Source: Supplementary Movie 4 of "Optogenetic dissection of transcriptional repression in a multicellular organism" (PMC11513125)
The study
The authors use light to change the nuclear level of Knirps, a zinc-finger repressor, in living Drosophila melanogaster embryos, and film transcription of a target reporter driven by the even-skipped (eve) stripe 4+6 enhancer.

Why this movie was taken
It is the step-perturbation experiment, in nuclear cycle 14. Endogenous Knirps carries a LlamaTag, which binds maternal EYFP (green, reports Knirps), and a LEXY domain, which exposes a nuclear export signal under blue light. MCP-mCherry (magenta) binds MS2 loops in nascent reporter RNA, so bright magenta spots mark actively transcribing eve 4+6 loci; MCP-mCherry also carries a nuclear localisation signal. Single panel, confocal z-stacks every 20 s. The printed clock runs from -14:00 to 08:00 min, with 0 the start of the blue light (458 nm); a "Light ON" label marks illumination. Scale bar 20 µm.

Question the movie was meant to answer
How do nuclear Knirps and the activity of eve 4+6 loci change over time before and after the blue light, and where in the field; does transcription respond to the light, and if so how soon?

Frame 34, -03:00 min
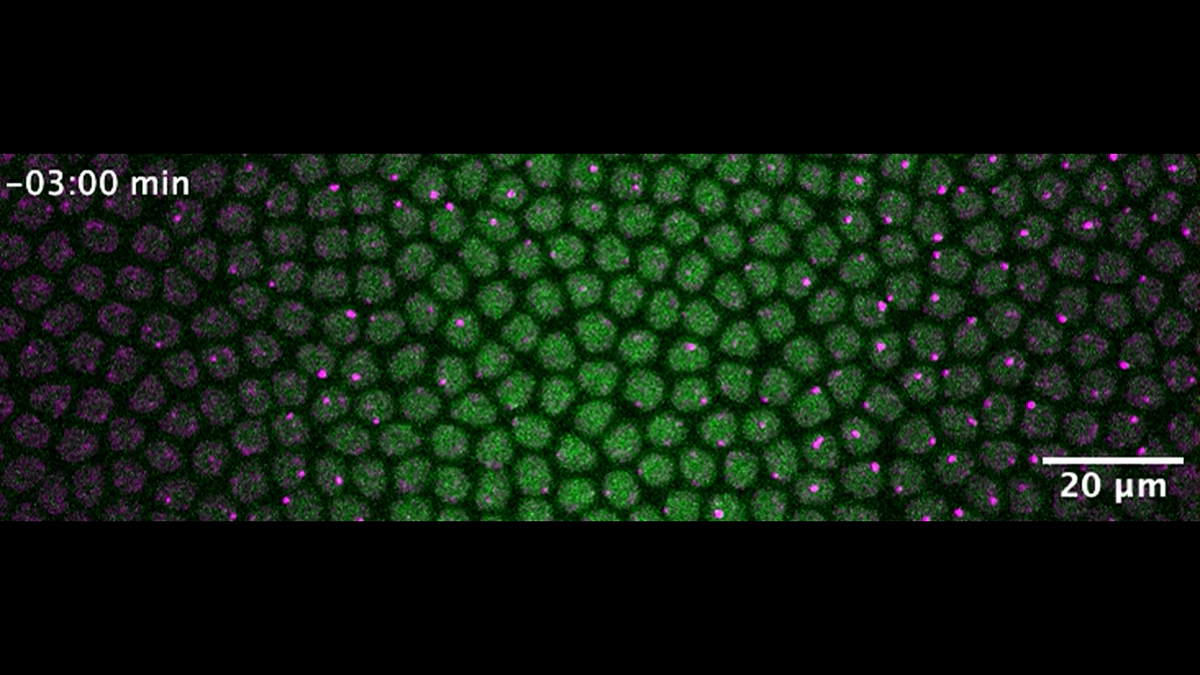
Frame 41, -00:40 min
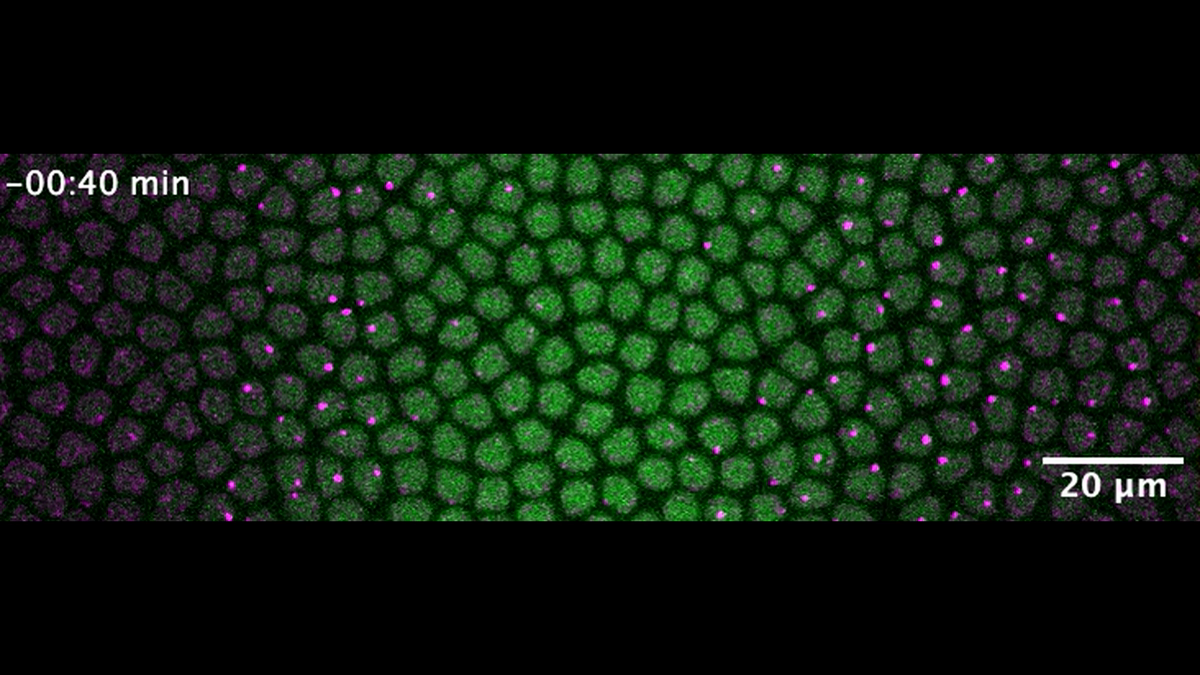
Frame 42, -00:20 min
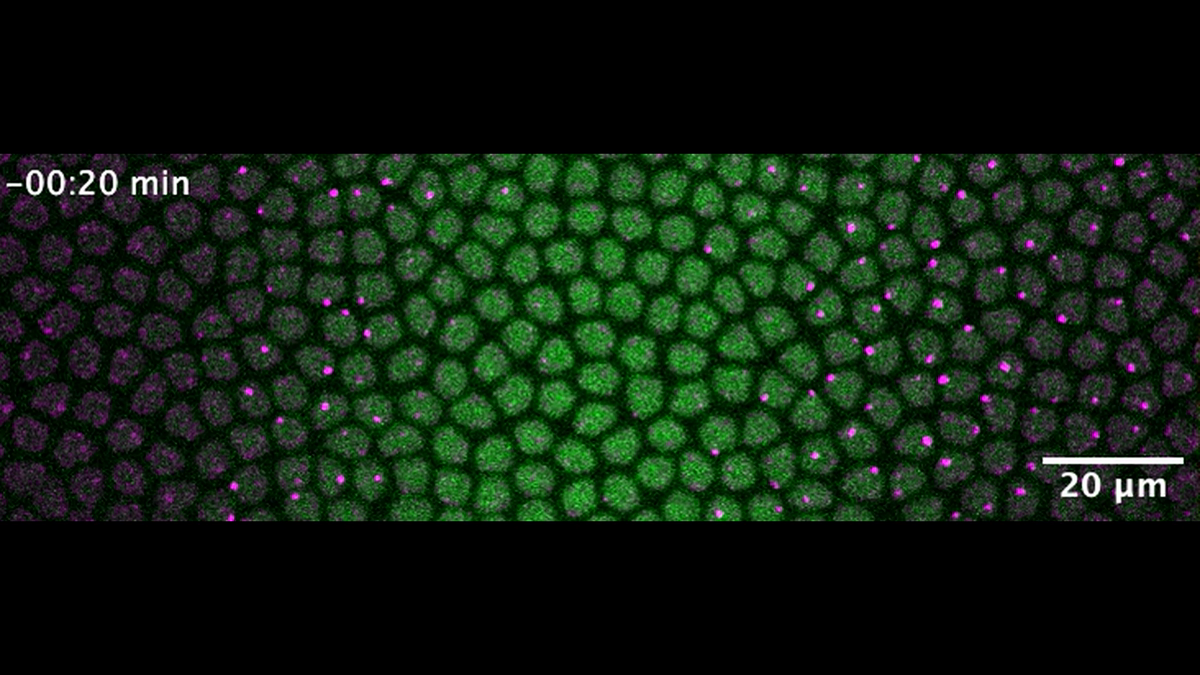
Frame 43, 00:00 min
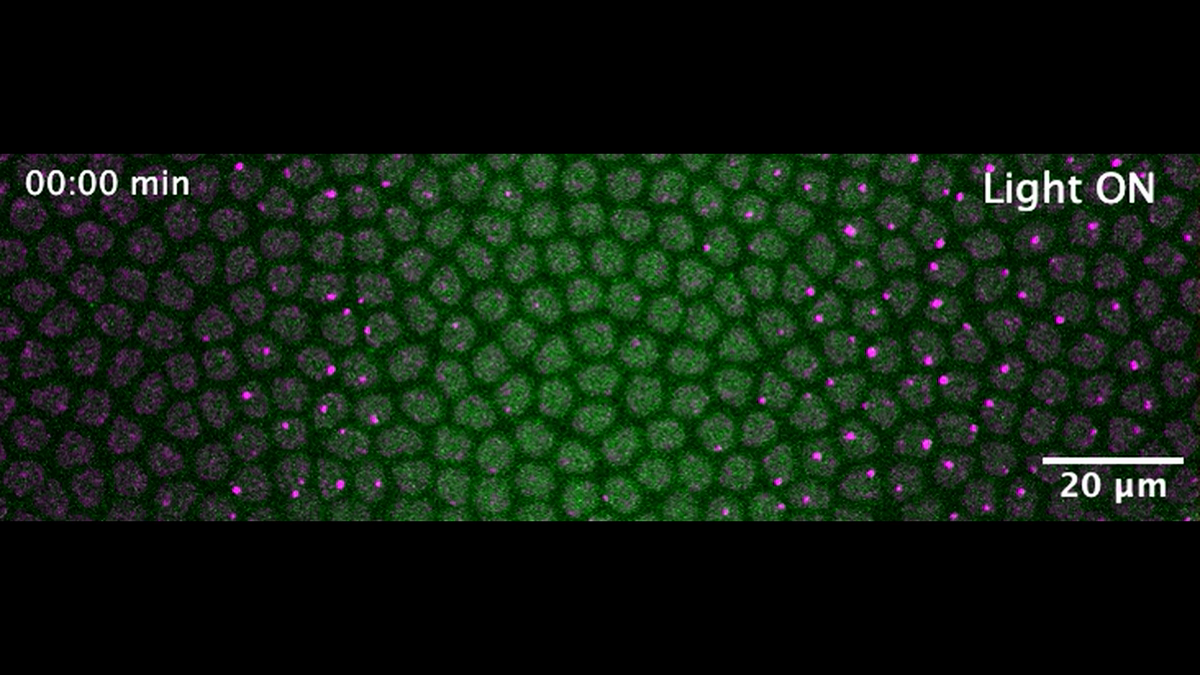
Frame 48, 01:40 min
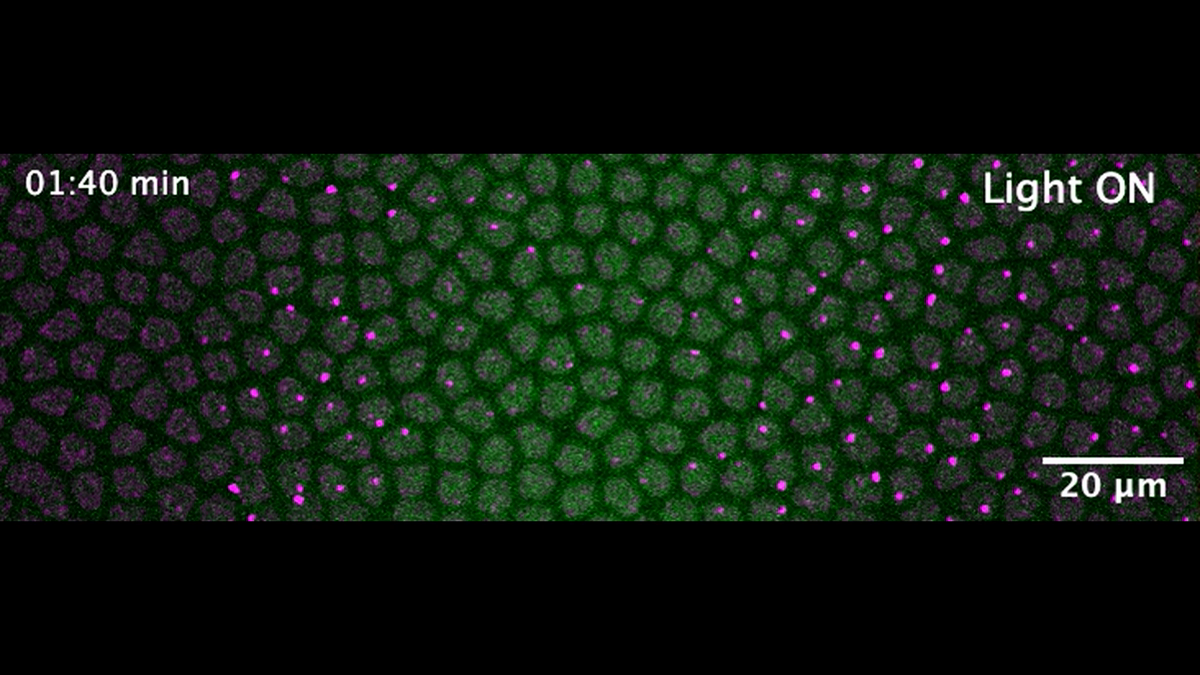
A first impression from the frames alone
The two outer borders may move the same way, as if the whole pattern shifts toward the silent flank. Seen: on the side opposite the scale bar, active loci appear roughly one or two nuclear rows further out late in the movie than at the start. This gain starts before the light. Activity at the outermost scale-bar edge thins late. The notes explain these two changes separately. Established: gap and pair-rule domains shift anteriorly during cycle 14. Inference: if the silent flank is anterior, a single moving positional input could explain both edges, independently of Knirps export. The embryo axis is not labelled, and few loci define each edge.

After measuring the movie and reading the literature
Outer stripe edges creep headward, not one rigid shift
Relative to tracked nuclei in one fly embryo, the head-side edge of this gene's active zone advances by about one to two nuclear rows while the tail-side edge thins only briefly; an embryo filmed without blue light does the same at both edges, as expected from known headward stripe movement at this stage.

The reader asked whether both outer borders of the eve 4+6 pattern move together towards the silent flank, as if one positional input slid along independently of Knirps export.

I tracked nuclei and scored each locus on or off in nucleus-fixed coordinates. What went against the claim comes first. In Movie 4 the posterior outer edge shows no significant net loss: of 33 nuclei, 8 gain and 10 lose activity. It thins before the light (13 lose, 5 gain), then stops; so this is not the late thinning described.

The anterior edge does advance. Of 50 nuclei there, 17 gain and 3 lose activity over the movie, and the border moves at -0.67 µm/min [-1.12, -0.25], with the same sign at three thresholds. Nuclear drift is at most about 2 µm. A start before the light is suggestive only: 16 gain and 6 lose, p = 0.06, and the pre-light velocity excludes zero at one threshold of three. Whether the two edges share a speed cannot be decided.

The unlit embryo of Movie 1 is the control. There, 25 of 41 anterior outer nuclei gain and 4 lose, and 17 of 22 posterior outer nuclei lose and none gain. The light is therefore not needed for either edge, at least in this one embryo.

A rigid shift of the whole pattern is contradicted. The posterior domain's centroid is nearly fixed in both embryos, and in Movie 1 stripe 6 narrows from both sides while stripe 4 travels. The Knirps band shifts, but unevenly: in Movie 4 its posterior flank retracts and its anterior flank holds, while in Movie 1 both move anteriorly.

The paper already plots a 2% anterior Knirps shift and assigns the outer stripe borders to Hunchback in the rebuttal. Its step-experiment plots, including Supplementary Fig. 10, stay within 6% of the Knirps centre, and I found no outer-border measurement under light. Berrocal and colleagues already showed that stripes 4–6 shift anteriorly by nuclei joining in front and leaving behind; others describe the gap-gene and pair-rule shifts upstream.

I conclude that this is ordinary, known expression flow. That its cause is Hunchback or any other input is inference, since only Knirps is imaged. What is left is small: in one lit embryo the anterior edge is still further out at the end. The outermost zones change less after light than in the unlit embryo, but with one embryo per condition, staging or registration is the likelier reason.

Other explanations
1. Nuclear drift: tested, rejected as main cause; ≤2.1 µm against a 12–15 µm contour change. Probability 0.03.

2. Detection or display artefact. Anterior: three thresholds agree over the whole movie, far-left 0–10 µm stays 0–4% on; but pre-light significance depends on threshold. Probability 0.05. Posterior in Movie 4: field margin, 18 outermost nuclei, masks for text; noise or margin effects may explain it. Probability 0.3 for that edge.

3. One moving positional input carrying the whole pattern: the rigid form is contradicted by the fixed stripe 6 centroid and opposite stripe 6 borders. A common input to the outer borders only is untested. Probability 0.1.

4. Light-caused spread: not needed, since the unlit embryo does it (25 gain, 4 lose of 41). A contribution in Movie 4 is not excluded: 14 of 50 anterior nuclei gain and 5 lose across the light step (p = 0.04), mainly just inside the edge (about 35 µm: 0.38 to 0.66), while outermost nuclei change little (8 gain, 4 lose of 42, p = 0.30). Probability 0.1 as a main cause.

Tests still missing: more illuminated and unlit embryos registered in absolute AP position; imaging of Hunchback or another gap protein. Neither can be run on these files.

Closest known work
Nearest: PMC7864633 (Berrocal 2020, opened): tracked nuclei, live eve-MS2; stripes 4–6 make small anterior shifts, with nuclei gained on the anterior edge and lost on the posterior edge, mainly by expression flow. Same phenomenon. Differs: whole locus, no optogenetics. Left as new: only that the anterior edge still advances in one embryo while Knirps is being exported.
PMC5633203 (opened): anterior boundaries of eve stripes 3 onward shift anteriorly until early gastrulation; fixed embryos and modelling.
PMC5832388 (opened): posterior gap boundaries shift anteriorly, not explained by nuclear movement; model.
PMC2646127 (opened): attractor account of gap shifts.
PMC10948998 (opened): Kr dosage moves stripe 4, proposed through hb and kni; different perturbation.
PMC5291410 (not opened, listed): maternal gradients and gap shift rates.

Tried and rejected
A low spot threshold picked up nuclear texture; replaced by the valley of the bimodal distribution. Border contours at 10–30% were noisy, so nucleus-bootstrapped velocities and per-nucleus gain/loss counts were added. The posterior 25% contour reaches the field edge and is uninformative in Movie 4. Movie 1 tracking from its first frames failed in early images and was restarted at frame 25. Movie 1 velocities for 10–20 min posterior and 30–38 min anterior are unconstrained and not used. The Gaussian Knirps centre alone overstated the shift of the peak, so flanks and maximum were checked. An earlier draft called the pre-light start established and Movie 1's movement stronger; the first is now suggestive, and the second is dropped for the anterior edge because the intervals overlap and the windows are not stage-matched.

